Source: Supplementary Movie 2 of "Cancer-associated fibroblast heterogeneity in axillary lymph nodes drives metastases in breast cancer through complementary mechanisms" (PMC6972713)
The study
The authors sort CAF subsets from patients' primary breast tumours and invaded axillary lymph nodes using surface markers, grow two of them (CAF-S1 and CAF-S4) as primary cultures, and compare their behaviour in functional assays.

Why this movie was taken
It is part of the comparison of the two subsets in three dimensions; a companion movie shows a CAF-S1 spheroid. Here, CAF-S4 cells formed a spheroid over 4 days in a hanging drop (about 8,000 cells per drop), which was then embedded in a 2.5 mg/ml collagen gel. No cancer cells and no drug are mentioned. Imaging began right after the collagen set. Single panel, transmitted light, 5× objective, no fluorescent marker; the dark body is the spheroid and the surrounding grey field is the collagen gel. One image every 15 min for 42 h, played at 8 frames per second. The field is about 2.4 × 2 mm (roughly 9 µm per pixel); no clock or scale bar is visible.

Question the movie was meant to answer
How do the spheroid and the collagen around it change, if at all, over 42 h, and when and where?

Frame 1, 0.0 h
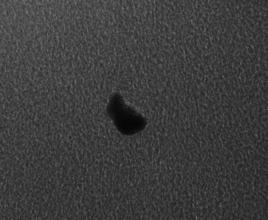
The system is a compact clump of roughly 8,000 human CAF-S4 fibroblasts, newly enclosed in fibrillar collagen I. In other work this subset is FAP-low but rich in CD29 (integrin β1) and α-smooth-muscle actin, a perivascular, myofibroblast-like profile. Such cells normally grip collagen through β1 integrins and pull on it with actomyosin. They can also leave a spheroid by extending protrusions between fibres, squeezing through pores or cutting them with proteases. The experiment asks which of these the cells do once collagen, rather than neighbouring cells alone, offers them adhesion: stay together, compact, contract the gel or invade it.

At the start, the cells are still held together by the contacts and matrix they probably built in the hanging drop. The aggregate is dense enough to block most light, with a smooth margin and no strands or single cells visible outside it. It is bent and elongated, about 0.4 mm long, with a narrower lobe joined to a broader one, so the cells did not round up fully, or were deformed in transfer. The surrounding gel looks uniform, with no aligned tracks or densified zone, so there is no sign yet of traction. Single fibres and thin protrusions would be missed at this resolution.

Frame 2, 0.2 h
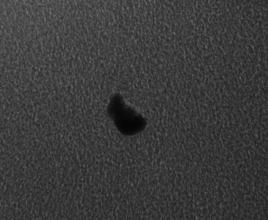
The CAF-S4 spheroid has not visibly responded to the collagen in this first quarter hour. It keeps its bent, two-lobed outline and smooth margin, and no strands or cells extend beyond it. The whole body shifts by only 3-4 µm, and the surrounding collagen shifts by the same amount in the same direction, so this is settling of the fresh gel or stage drift rather than a pull by the cells.

This quiet start says little about whether the cells can contract or invade. Fibroblasts can begin binding collagen through integrins within minutes, but building adhesions and enough collective tension to deform an aggregate of this size usually takes longer. Surface cells may therefore already be attaching, unseen at this resolution. The gel's grain is largely the same pattern from one frame to the next, so its movement can be followed: apart from the shared drift it converges on the aggregate by only about 0.3 µm, which collagen that is still setting could explain.

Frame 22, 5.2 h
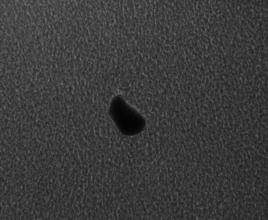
The CAF-S4 cells are pulling their aggregate into a smoother, more compact body rather than leaving it. Over these five hours the cleft between the lobes gradually fills until that flank is nearly straight. The tip of the narrower lobe draws in by roughly 15 µm, the outline shrinks by about 4%, and this lobe becomes as opaque as the rest, so its cells are probably packing closer or piling deeper along the light path.

Cohesive cells with contractile actomyosin behave somewhat like a liquid with surface tension, which would smooth a concave margin first. That is the likeliest cause, though slight tilting or refocusing could explain some of the darkening and sharper edge. The collagen responds only weakly so far: its texture creeps about 3-6 µm toward the aggregate, more close by than far away. Cells beginning to pull could do this, but so could late settling of the gel or the aggregate's own surface tension, which draws collagen in before cells leave glioblastoma spheroids [PMC11069407].

No strands or cells have emerged. By 4.5-5.2 h a faint bright patch lies just beyond the retracting tip, possibly collagen strained by its withdrawal, but an optical edge effect could look the same.

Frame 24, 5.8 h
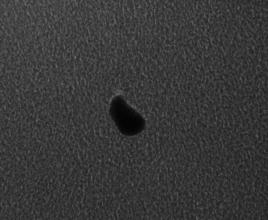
The CAF-S4 cells keep their aggregate intact while the change at its surface concentrates around the narrower lobe. Over this half hour the tip barely moves and becomes slightly blunter, and the overall outline is nearly unchanged, so the earlier compaction has slowed or is now too small to resolve.

The bright patch beyond the tip persists and becomes a clearer cap, with a faint rim continuing down the lobe's flank. Its persistence makes random grain an unlikely cause. Cells at the tip may be sending out protrusions there, or gathering attached collagen where the surface is most curved; a fluid-filled gap left by the withdrawn tip, or light refracted at a rounder edge, would look similar. Beyond this zone the collagen texture is creeping toward the aggregate from all sides, by about 0.4 µm in this half hour. Some inward pull on the gel is therefore present, though it is still weak enough for settling or surface tension of the aggregate to account for it. No cells or strands are seen leaving.

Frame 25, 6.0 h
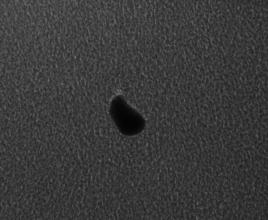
The CAF-S4 aggregate did not visibly change shape in these 15 minutes. Its tip, flanks and broad lobe keep the same outline to within a few micrometres, and no cells or strands have emerged. The cells are therefore still holding together, and any further compaction is too slow to resolve over one interval, in keeping with the slowing noted at 5.8 h.

The bright cap stays just beyond the narrow tip, now looking more speckled, though image sharpness varies enough between frames to explain that. Its fixed position fits a local, lasting feature at the tip, such as collagen gathered by attached cells or short protrusions entering the gel, but a fluid gap or refraction at the curved edge would also stay put. The collagen around the aggregate converges on it by about 0.4 µm, faster than its average over the first five hours. That is the likelier sign of cells taking hold: traction appears to be building, while invasion is not yet established.

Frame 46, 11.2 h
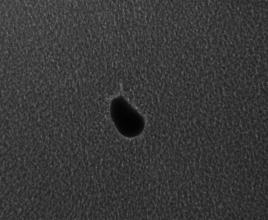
The CAF-S4 cells have probably begun both to enter the collagen beyond the narrow tip and to pull on it, although the aggregate stays whole. The cap there tapers by about 7.8 h and lengthens into a thin strand reaching roughly 120 µm into the gel by 10.5 h, then changes little. The growth, roughly 15-20 µm/h, fits fibroblasts extending protrusions or crawling out in single file. The tip itself retreats by only a few micrometres, so the fluid-gap and refraction explanations are now less likely.

Meanwhile the collagen across the field moves toward the aggregate, by about 15 µm close to it and 9 µm far away, and the rate settles near 2 µm/h. Displacement that points inward from all sides and fades with distance is what contracting spheroids produce in other work [PMC7192581]. Because the strand advances against this inflow, it is unlikely to be just collagen being reeled in, though stretched fibres may guide it.

From about 8-11 h a faint, patchy rim shows along more of the margin, possibly early protrusions or gathered collagen. The concave flank fills further, and the broad end lies about 12 µm farther from the strand, so the aggregate is reshaping rather than simply shrinking.

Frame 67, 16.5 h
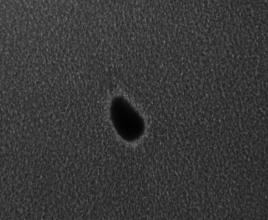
The CAF-S4 aggregate is now lengthening rather than compacting, while its cells keep drawing collagen in. Its narrow tip stays almost fixed and its width barely changes, but its broad end advances about 35 µm into the gel at roughly 7 µm/h. The concave flank keeps straightening, and the outline grows by about 10%, so the early compaction did not persist. Cells may be pushing out together as a cohesive front, or the body may be flattening or tilting; added cell volume need not be involved. Over the same time the collagen converges by another 10-14 µm, still near 2 µm/h, so the gel is being contracted while the core expands rather than shrinks. The pull therefore probably comes from surface cells gripping the matrix.

The strand at the tip persists to about 13 h, then shortens and blurs into a broader fringe. The collagen ahead of it moved about 18 µm toward the core in this interval, which may have carried part of the strand back. Meanwhile the rim becomes a wider halo around most of the margin, clearest at the broad end from 13-14 h. Surface cells are probably sending short protrusions into nearby collagen and gathering its fibres. Softer focus could exaggerate the halo. No detached cells are visible.

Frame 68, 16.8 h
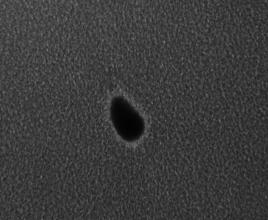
The CAF-S4 aggregate shows no clear change over these 15 minutes: its narrow tip and broad end stay in place to within a few micrometres, and no cells have detached. This does not mean that lengthening has stopped, because an advance of about 7 µm/h would move the broad end by only about 2 µm, too little to see. The formerly concave flank looks slightly more indented, but by too little to show that its straightening has reversed.

The collagen does still move: its texture converges on the aggregate by about 0.5 µm, the same 2 µm/h as in the hours before, so the cells' pull is steady rather than intermittent.

The halo persists around most of the margin, including the fringes at the narrow tip and beyond the broad end. Its persistence fits surface cells holding short protrusions in the adjacent collagen, fibres gathered by their pulling, or both. Faint streaks in it are too close to the gel's grain to decide between these, and no aligned tracks are seen farther out.

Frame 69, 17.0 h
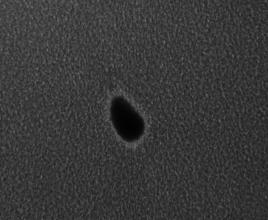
The CAF-S4 cells keep their aggregate intact, with no resolvable change in it over these 15 minutes. The narrow tip, both flanks and the broad end hold their positions to within a few micrometres, and no strand or detached cell appears. The slight extra indentation of the formerly concave flank noted at 16.8 h has not deepened, so it was probably flicker rather than renewed bending. Slow lengthening could still be continuing, since the earlier rate would again add only about 2 µm.

The halo also stays in place, including the fringes beyond the tip and the broad end. Its persistence suggests a lasting zone of contact, probably surface cells holding short protrusions in the collagen, gathering fibres, or both. Beyond the broad end the faint streaks look more parallel, but they are too regular and too like the image grain to count as collagen aligned by traction. The collagen at a distance is nonetheless being pulled: it converges by another 0.5 µm. The cells thus deform the gel far beyond the halo while none is seen to escape.

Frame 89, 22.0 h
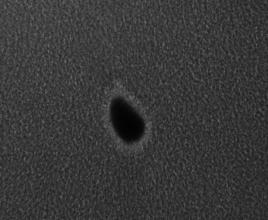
The CAF-S4 cells are now probably working outward into the collagen from most of the surface, while they keep pulling it in. The core's broad end advances about 15-20 µm in five hours and the tip follows it by about 7 µm, so the earlier lengthening has largely slowed. The halo, in contrast, widens from about 19.5 h. By 22 h it reaches very roughly 60-90 µm from much of the margin, and the fringe at the narrow tip again extends as a peak, perhaps 150 µm out.

The collagen converges by another 10 µm over the same time, almost as much far away as near the core. A fringe that spreads outward against this inflow, around a core that grows slightly, fits elongated fibroblasts or their protrusions entering the gel better than collagen merely being reeled in. Gathered fibres could still contribute, and no radial order in the fringe stands out from the gel's grain. Softer focus may broaden the rim somewhat, but would not produce its steady growth. The renewed tip extension suggests the earlier strand's fading did not end outgrowth there. No clearly detached cells are visible, so this looks like early, still-connected invasion combined with gel contraction.

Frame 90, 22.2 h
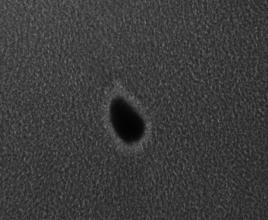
The CAF-S4 aggregate shows no resolvable change over these 15 minutes. Its core holds its outline to within about 5 µm, the fringe reaches about as far into the collagen as before, and no cell has clearly detached. This does not mean outgrowth has paused: fibroblasts moving at the 15-20 µm/h estimated for the earlier strand would gain only about 4-5 µm, too little to see.

The peak beyond the narrow tip reappears in nearly the same place, so at least part of the fringe is lasting structure rather than random grain. That fits elongated cells or protrusions lodged in the gel and still connected to the core, though collagen held under steady tension would look much the same over so short a time. The gel farther out shows no aligned tracks, yet it is being pulled: apart from a drift shared with the core, it moves about 0.5 µm inward from all sides, even near the edge of the field. Tension from this small aggregate therefore reaches at least several of its own diameters away.

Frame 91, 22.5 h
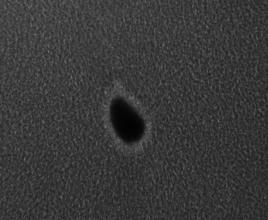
The CAF-S4 aggregate again shows no resolvable change: its core keeps its outline to within about 5 µm, the fringe reaches no farther into the collagen, and no cell has clearly separated. Fifteen minutes is too short to tell slow outgrowth from a pause.

The peak beyond the narrow tip stays in place for a third consecutive frame, as do a few small bright spots within the fringe along both flanks. Such lasting spots could be refractile cell bodies or thicker parts of protrusions, but knots of gathered collagen would look the same. Short streaks perpendicular to the surface are no clearer than the flicker in the gel's grain. The fringe therefore still fits surface cells lodged in the gel and connected to a cohesive core. The collagen farther out keeps creeping toward them, by another 0.5 µm, so the cells hold a steady pull on the matrix even when their own outline is still.

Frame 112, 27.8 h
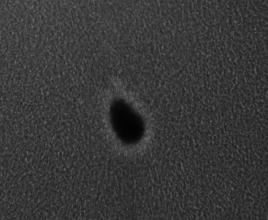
The CAF-S4 cells are probably still moving slowly into the collagen while staying connected to a dense core and contracting the gel around it. The fringe reaches about 20 µm farther beyond the broad end and roughly as much along parts of the flanks, averaging only about 4 µm/h. The peak beyond the narrow tip persists, extends perhaps 30 µm farther, and from about 26 h sits on a broader, fainter base, as if more surface cells were entering the gel around the first outgrowth.

The core keeps its size but moves: its tip draws back by about 11 µm and its broad end advances by about 8 µm in the same direction. The gel as a whole drifts about 5 µm that way, so much of this is a shared shift, from the stage or an uneven pull on the gel, rather than cells leaving the tip. Its margin also becomes less sharply opaque, which softer focus may explain.

Apart from that drift the collagen converges by another 11 µm, nearly equally near and far. Because the fringe spreads outward against this inflow, collagen simply being reeled in cannot account for it. No cell has clearly detached, and the gel farther out shows no aligned tracks.

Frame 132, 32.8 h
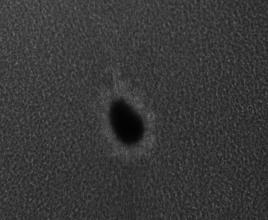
The CAF-S4 cells are probably still invading the collagen from a cohesive core, fastest beyond the narrow tip, and still pulling the surrounding gel in at about 2 µm/h. The tip outgrowth lengthens from roughly 190 to 280-300 µm, mainly between about 29.5 and 32 h, while the core tip stays nearly fixed. Its overall rate, close to 20 µm/h, matches the first strand and fits fibroblasts crawling or extending protrusions along one path. By 32 h it is a thin strand rising from a broader base, as if more cells were entering behind the leaders.

The collagen ahead of the strand moves about 14 µm toward the core in the same five hours. The strand thus grows some 100 µm against the flow of the gel, which is strong evidence that it is not just collagen reeled in, although stretched fibres may guide it or add to its contrast.

Elsewhere the fringe advances more slowly, by perhaps 20-30 µm beyond the broad end. Two bright spots beside the formerly concave flank persist for two hours or more, so they are probably refractile cell bodies or bundled processes rather than grain. The core's width hardly changes, so the loss of cells is small or hidden by its opacity. No detached cell is clear.

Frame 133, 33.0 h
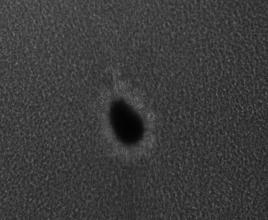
The CAF-S4 cells show no resolvable advance or retreat in these 15 minutes: the core keeps its outline to within about 5 µm, and the strand beyond the narrow tip and the fringe around the rest of the margin reach about as far as before. Continued outgrowth at the earlier 20 µm/h would add only about 5 µm, so this does not show a pause.

One of the bright spots beside the formerly concave flank stays in place, roughly 80 µm from the core, as a small bright ring with a darker centre. That fits a refractile cell body lodged in the collagen, though whether it is still connected to the core cannot be resolved. The neighbouring spot, nearer the tip, now breaks into oblique stripes too regular to read as new protrusions. The gel farther out shows no aligned tracks but keeps converging on the aggregate, by about 0.5 µm here, so the cells' pull is long-ranged and continuous.

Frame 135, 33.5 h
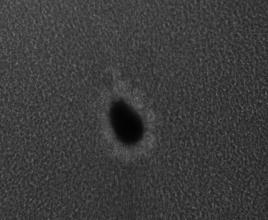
The CAF-S4 cells hold their position over this half hour while the collagen continues to come toward them. The core keeps its outline to within a few micrometres, and the strand beyond the narrow tip and the surrounding fringe reach no measurably farther. At the earlier 20 µm/h the leading cells would gain about 10 µm, close to the limit of what can be seen, so slow advance and a pause remain indistinguishable. The gel converges by about 1 µm, the same 2 µm/h as before.

Beside the formerly concave flank, the spot that had broken into stripes is again a single compact bright patch close to the core. Something refractile therefore probably lies there, such as a cell body or bundled processes, although gathered collagen remains possible. The ringed spot farther out also stays in place but becomes fainter and more elongated, while a similar ring emerges within a diffuse patch near the broad end. Focus or image sharpness could produce such changes, so the lasting position of these spots is better evidence for cells than the ring shape stressed at 33.0 h. No cell visibly detaches.

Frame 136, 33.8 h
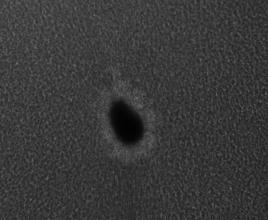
The CAF-S4 cells show no resolvable movement over these 15 minutes: the core keeps its outline to within a few micrometres, the strand beyond the narrow tip still reaches about as far into the collagen, and the fringe around the margin neither widens nor retreats. A still image over this interval fits slow outgrowth of a few micrometres as well as a pause, and no cell visibly detaches. The collagen itself continues to be drawn in, by about 0.5 µm, so contraction goes on whether or not the cells advance.

The compact spot close to the formerly concave flank stays in place, though dimmer, which keeps a refractile cell body or bundled processes there plausible. The two rings farther out, along that flank and near the broad end, both dissolve into diffuse fringe. Two cells rounding up and then spreading again together within minutes is unlikely, so the rings were probably products of image sharpness, and the 33.0 h reading of one as a lodged cell body is weaker. The fringe itself persists, so outgrowth still connected to a cohesive core remains the best reading.

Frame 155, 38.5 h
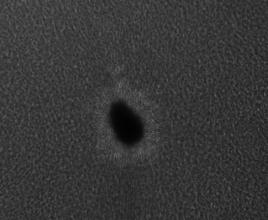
The CAF-S4 cells are probably still spreading into the collagen around most of the core, and still contracting it, but their lead outgrowth has stopped lengthening quickly. The fringe widens gradually by roughly 20-40 µm along both flanks and less beyond the broad end, making the invaded zone more even, while the surrounding gel converges by another 10 µm.

Beyond the narrow tip, the strand's far end stays about 280-300 µm out, while its middle fades. From about 36 h, a small bright patch sits there, separated from the peaked base by a faint gap. The collagen around it moves about 14 µm toward the core over this interval, so a patch that stays put is either inching outward through the gel or only loosely tied to it, although this shift is near the limit of what can be judged. One or a few leading cells may have broken away, but a thin or out-of-focus link could remain, so detachment is only a possibility.

The formerly concave flank becomes slightly indented again by 38.5 h, and the compact spot beside it fades. Surface cells leaving this flank could thin it, though local contraction or focus could look similar. The core otherwise keeps its size, so the aggregate remains cohesive, and no aligned collagen tracks are visible farther out.

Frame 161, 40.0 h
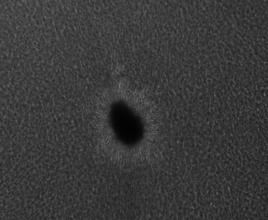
The CAF-S4 cells mostly hold the ground they have invaded and keep pulling on the gel. The core keeps its outline to within about 5 µm and the fringe gains no measurable width. The bright patch beyond the narrow tip stays about 280-290 µm out. At the strand's earlier 20 µm/h it would have moved about 30 µm, so the pause of the lead outgrowth is probably real. Leading cells may be gripping the collagen, extending and retracting without net progress, or limited by the pores around them. The patch could also be gathered collagen, and its separation from the peaked base remains unproven.

From 39.2 h, a small bright patch appears in the fringe beside the broader part of the core and stays in place to 40 h. A cell body or bundled processes may have come into focus there, but its oblique stripes resemble image grain and are not evidence of separate protrusions.

The collagen converges by about 3 µm in these 90 minutes, near and far alike, so contraction continues at close to 2 µm/h without any shrinkage of the core. Cells in the fringe, rather than the core drawing itself in, are the likelier source of this pull. No aligned tracks are visible in the gel farther out.

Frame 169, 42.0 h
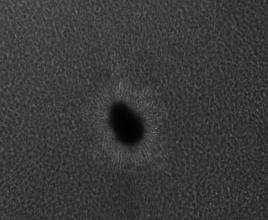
The CAF-S4 cells end the recording as a cohesive core surrounded by a fringe that is probably cells and protrusions in the collagen, which they are still pulling in. Over these last two hours the core keeps its size and the fringe hardly widens, so outgrowth is slow or stalled, yet the gel converges by another 4 µm. Contraction has therefore not stopped with the advance. In all, the collagen has moved about 90 µm toward the aggregate near it and about 70 µm toward the edges of the field.

Short streaks pointing away from the core become distinct around much of the margin, the first time they stand out from the gel's grain. Elongated cells, or collagen stretched between fringe and gel, could give this radial order.

Beyond the narrow tip, the patch gradually fades into the gel's grain, while the peaked base, reaching roughly 160-170 µm, persists. The leading processes may have retracted, thinned or left focus; the patch never moved away, so the possible detachment raised at 38.5 h gains no support. The striped patch noted at 40.0 h also fades, weakening its reading as a cell body. On the opposite flank, bright specks about 100 µm from the core at 42.0 h are possibly a refractile cell, though image sharpness could explain them.

Overall, early compaction gave way to limited, mostly connected invasion together with sustained, long-range contraction of the collagen.

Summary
CAF-S4 fibroblasts stay together as a cohesive aggregate, invade the collagen only a short way, and pull the gel toward themselves from across the whole field. During the first 5 h cell-cell tension seems to dominate: the cleft fills, the narrow lobe draws in, no outgrowth is visible, and the gel creeps inward at well under 1 µm/h. Between about 5 and 9 h this rises to roughly 2 µm/h and then stays nearly constant to 42 h, so collagen ends about 90 µm closer to the core nearby and about 70 µm closer far away. The rise coincides with the first outgrowth, a strand that extends from the narrow tip at 15-20 µm/h to 10.5 h and shortens after 13 h. A rim appears from about 8-12 h, becomes a near-complete halo by 13-14 h and widens from 19.5 h. A second lead outgrowth beyond the tip reaches 280-300 µm by 32-33 h, stalls and fades by 42 h. The fringe then spans roughly 100-170 µm around much of the core. The core does not shrink: after a 4% loss its outline grows by about a quarter, mostly at its broad end between 10 and 22 h. No cell clearly detaches.

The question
The movie answers most of it. The spheroid compacts slightly, then enlarges and grows a fringe: the margin is bare at 0 h, with a tip strand at 11.2 h, a halo at 22.2 h, a long tip outgrowth at 33.0 h and a broad fringe at 42.0 h, when radial streaks first stand out from the gel's grain. The collagen is contracted throughout, clearly from about 6 h. Its displacement points at the spheroid from all sides and fades with distance, as around contracting tumour spheroids in other work [PMC7192581]; a change of magnification would grow with distance instead. What fills the fringe is not resolved, but it and both strands advance against the inflowing gel, so cells and protrusions are likelier than collagen simply reeled in. Aligned fibres cannot be seen at this scale. In the companion movie, one CAF-S1 spheroid does the reverse: its fringe spreads beyond about 350 µm while the distant gel moves in only about 20 µm. One spheroid of each cannot show whether this is typical.

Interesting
First, the gel contracts strongly while the core grows. Surface cells gripping collagen and pulling hand over hand would explain this, with the drawn-in matrix packed into the fringe. The contraction is well supported; the mechanism is a guess, since late gel settling or passive tension of the aggregate can also draw collagen in [PMC11069407], though these explain less well a steady pull lasting 36 h. Beads in the gel, a cell-free gel, and myosin or β1-integrin inhibition would test it.

Second, both major outgrowths arise at the narrow tip. High curvature may concentrate tension there, or collagen stretched by the first strand may guide the second. The repeated site is well supported; the cause is a guess. Spheroids moulded to set shapes, with collagen reflection imaging, would test it.

Third, lead strands fade while the fringe persists. Leaders may be held back by the inflowing gel, retract when tension in the group exceeds their grip, or stall in small pores; leaving focus could also explain it. Sparse membrane labelling with varied collagen density would show which applies. The core also ends about 65 µm from where it began, away from the tip, but most of this shift is shared by the gel, so stage drift or an uneven pull explains more of it than migration does.

